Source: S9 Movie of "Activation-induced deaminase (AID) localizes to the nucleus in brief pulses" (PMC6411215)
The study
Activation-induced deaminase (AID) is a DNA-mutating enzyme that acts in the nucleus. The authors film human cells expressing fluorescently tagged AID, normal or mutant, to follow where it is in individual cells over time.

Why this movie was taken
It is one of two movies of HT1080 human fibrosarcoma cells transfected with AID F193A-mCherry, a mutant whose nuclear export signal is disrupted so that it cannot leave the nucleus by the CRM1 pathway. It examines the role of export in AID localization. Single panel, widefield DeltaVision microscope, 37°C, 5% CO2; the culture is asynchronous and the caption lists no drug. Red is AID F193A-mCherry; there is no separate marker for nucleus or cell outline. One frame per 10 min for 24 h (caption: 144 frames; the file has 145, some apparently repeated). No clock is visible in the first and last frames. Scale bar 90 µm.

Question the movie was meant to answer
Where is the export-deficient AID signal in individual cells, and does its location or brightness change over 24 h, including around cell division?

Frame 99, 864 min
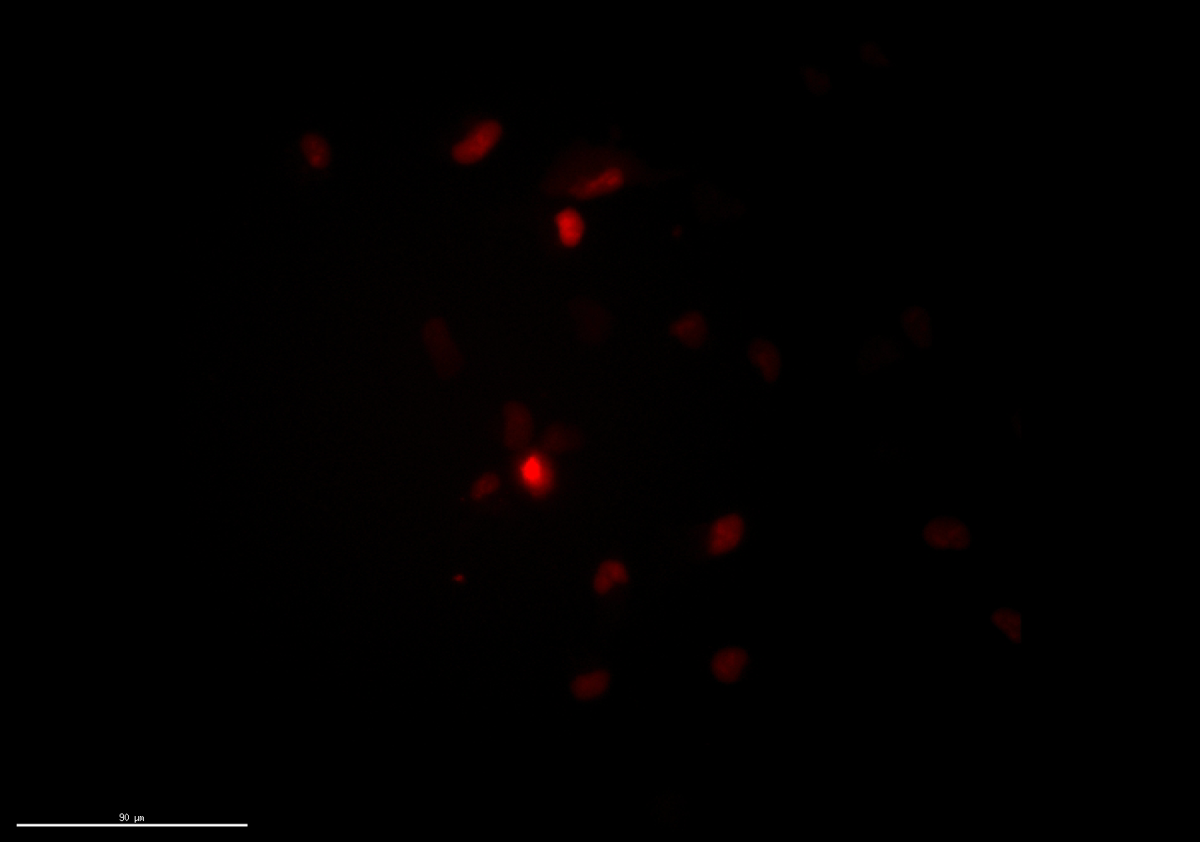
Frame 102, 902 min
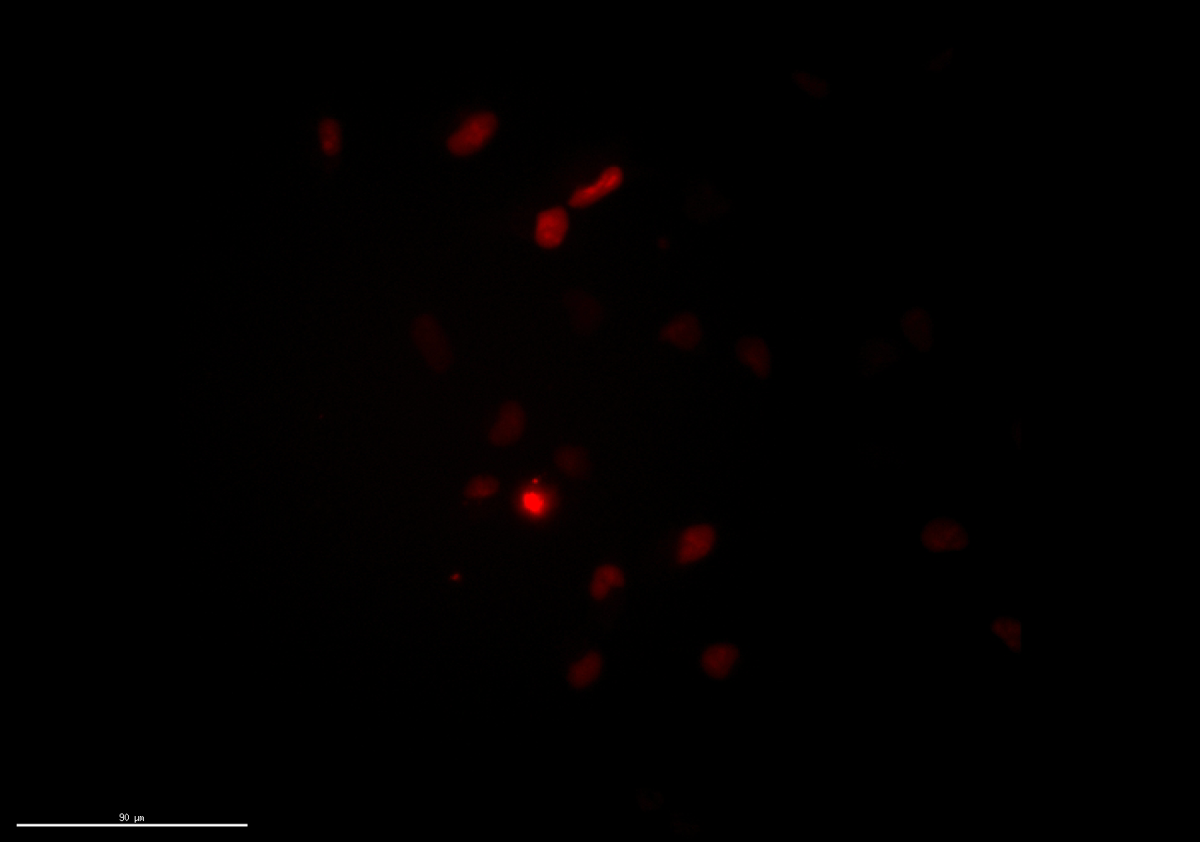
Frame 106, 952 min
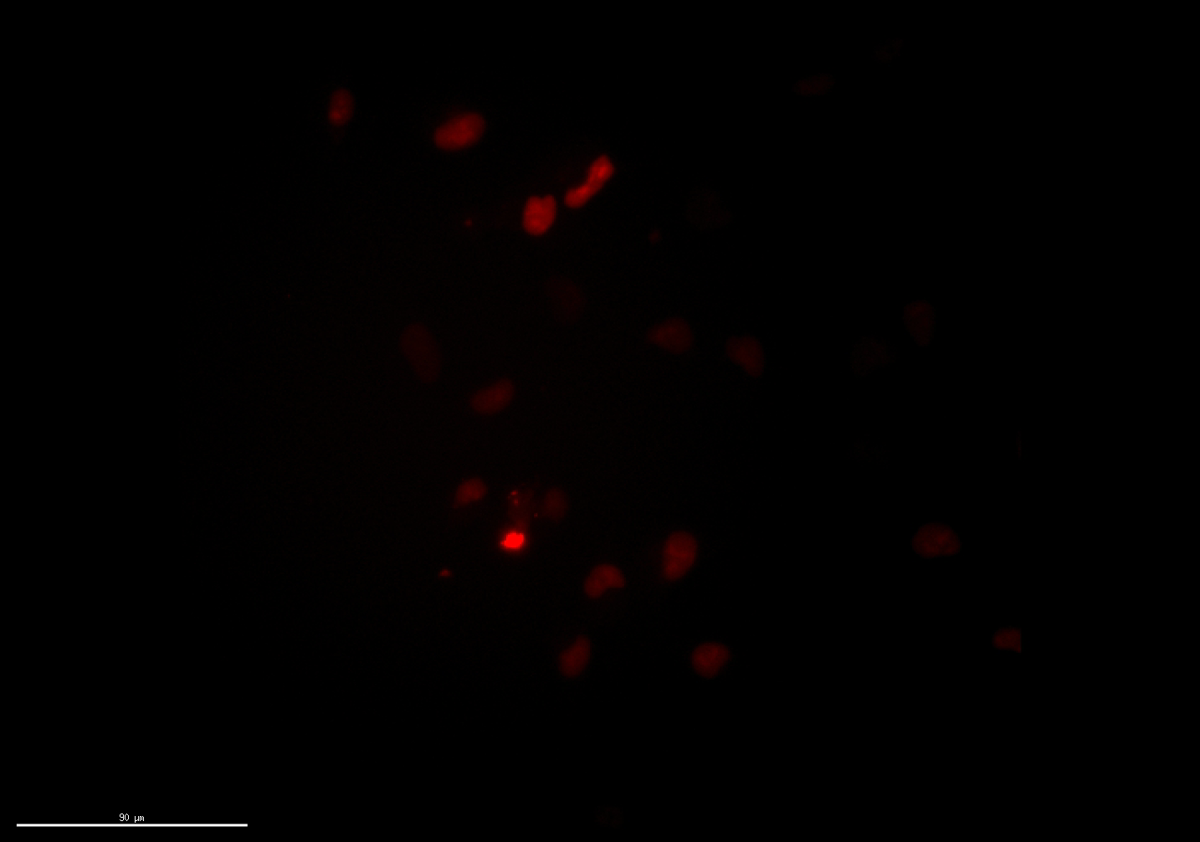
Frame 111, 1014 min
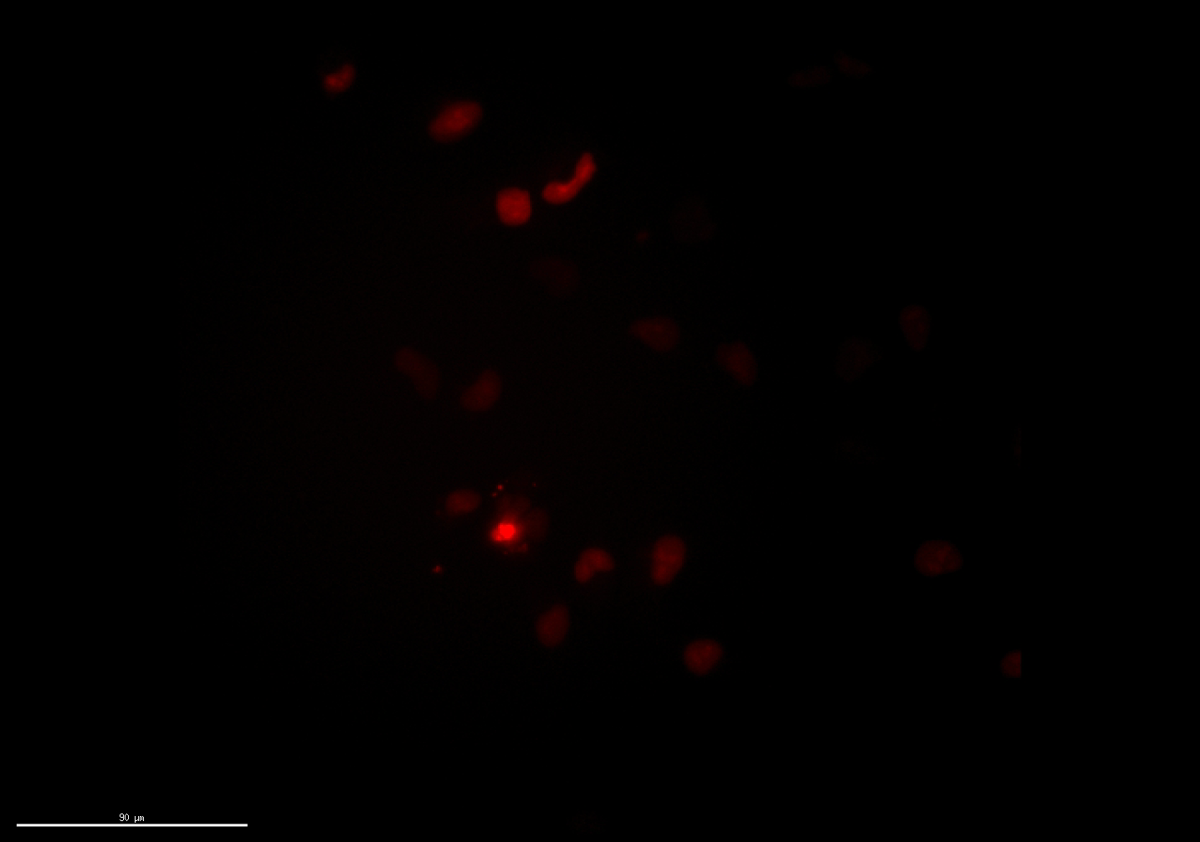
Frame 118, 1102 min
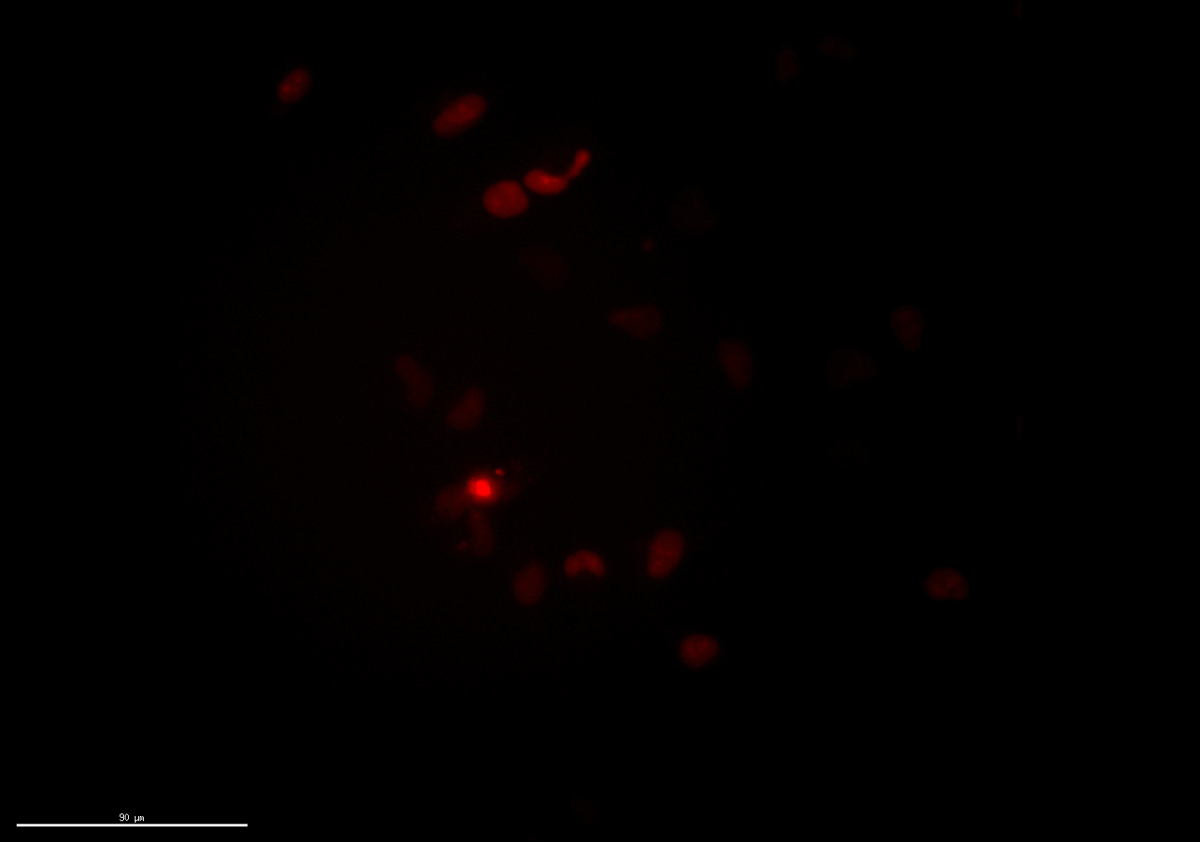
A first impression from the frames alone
One newborn nucleus leaks AID F193A-mCherry about four times and recovers each time. Frames: the nucleus stretches from about 14 to 24 µm. At 864 min it loses about a third of its signal while AID fills a spindle-shaped cytoplasm; over 90% is back by 902 min. Fresh haze appears at 1039, 1114 and 1190 min, each time beyond the thin end, and clears within several frames. The cell does not round and produces no daughters. Known: interphase envelope ruptures occur in cancer cells and can be resealed. Inference: repairs succeed but one weak site stays fragile. This matters for a DNA mutator whose nuclear confinement is being measured, and the study background does not anticipate it. The 864 min event is strong and the later three are weaker.

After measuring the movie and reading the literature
One nucleus leaks AID four times, then refills
After one cell divided, one daughter's nucleus spilled its trapped AID into the cytoplasm four times and took most of it back within about 30 minutes, which looks like a nuclear envelope that tears and reseals, although the paper already counts such events as AID "signal attenuation" and no envelope marker was filmed.

No envelope marker was filmed, so rupture here is an inference. What is seen is a leak.

AID F193A lacks its export signal and should stay in the nucleus. In one daughter of the brightest cell it leaves four times. At frames 99, 113, 119 and 125 the nucleus loses 43, 17, 19 and 24% of its summed signal in one 10 min step, against a quiet-step SD of 1.6%. The cytoplasm brightens in the cell's own shape while the combined signal changes 1-6%, so AID has moved rather than been destroyed. Three frames later 73-100% of the loss is back. The nucleus is drawn out from about 14 to 26 micrometres and later hooked, without rounding. The sister leaks too, at frames 122 and 140.

The source paper shows this. Fig 4C Cell 2 is this cell and first leak, and a Fig 4A timeline marked "4,3" fits both daughters by eye. The authors call it attenuation and list retention, import, exit and proteolysis. I found no mention of envelope rupture. S1 Table, S3 Fig and S7 Fig were not opened.

A second nuclear protein gives a partial test. S2 carries AID-GFP and mKO2-CDT1. In the cell at the position of Fig 1B Cell 1, CDT1 drops to 0.62-0.80 and fills the cytoplasm in 4 of 6 AID-GFP entries; only 1 of 542 quiet steps looked similar. Three interior leaks in two nuclei without visible AID-GFP suggest AID is not required. Opposite movement of unrelated proteins is most simply a hole.

The counts also limit the claim. Two entries in that cell show little CDT1 loss. Across S2, 4 of 12 candidates co-leak, all in one cell. In S3 it is 2 of 35, the featured cell keeps its nuclear CDT1, and no AID-negative leak appears in 837 steps. AID-GFP can become brighter in the nucleus than the cytoplasm, which a hole alone does not predict. S3 scoring was noisy and uncurated, so it neither confirms nor cleanly refutes.

Repeated rupture of deformed nuclei is known, including in HT1080 lines and after mitosis. What I did not find in print is its link to this paper's AID events. I put rupture at 0.82 for this cell, and 0.7 that some published pulses share it. That most do is not shown, and one lasting weak site is untested.

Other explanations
1. AID-specific regulated movement (CRM1-independent exit, changed import or retention): for, most scored S2/S3 pulses show no clear CDT1 loss, and AID-GFP N/C can exceed 1; against, loss within one frame with haze in the main movie, and CDT1 leaving with 4 of 6 entries in one S2 cell. No second cargo was filmed in the main movie, so it is not excluded. About 0.11.
2. Bulk proteolysis: against, total changes only 1-6%. About 0.01.
3. Focus change or nucleus turning: against, haze has the cell's outline, four abrupt drops with gradual return, sister does not drop at the same frames where measured. About 0.03.
4. Mitotic breakdown: no rounding or daughters. Under 0.01.
5. Neighbour or bleed-through: sister's leak contaminates the surround at frame 122 only, and the upper nucleus does not drop then. In S2, bleed-through predicts nuclear red rising with green; it falls. About 0.02.
Light damage could cause rupture; that is a cause, not an alternative, and is untested.

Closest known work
PMC6411215 (source, opened): same cell and event, named attenuation; no envelope explanation.
PMC4962089 (opened, passages), nearest known: repeated spontaneous ruptures seen as over 20% loss and recovery of mCherry-NLS, about two per nucleus in 15 h and up to 15, tied to nuclear deformation, in Lmna-null MEFs and HT1080 LMNA knockouts with wild-type controls. Same behaviour; different cargo.
PMC13761373 (opened, passages): blebs typically form within 12 h of mitosis and then rupture repeatedly (2.2 per bleb in wild-type MEFs); bleb-first also in HT1080. Same sequence; here a rod or hook, not a classic bleb.
PMC8928808, PMC8657813 (abstracts only).
LEFT AS NEW: only the link between rupture and this paper's AID events. Title/abstract searches found none; full texts citing the source were not searched.

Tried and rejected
Repeated frames and saturation: rejected. A threshold of 60 lost the thin lobe and exaggerated drops; replaced. The stretched clock and "one" leaking daughter: rejected. My earlier wording that many or most pulses are ruptures: withdrawn, since co-leak was 4 of 12 in S2 (one cell) and 2 of 35 in S3. Many S3 candidates come from edge, saturated or poorly segmented nuclei, but I did not curate them, so this is not a clean negative either. A check crashed after its S2 section; only printed results are used. S8 and S10 were judged by eye.

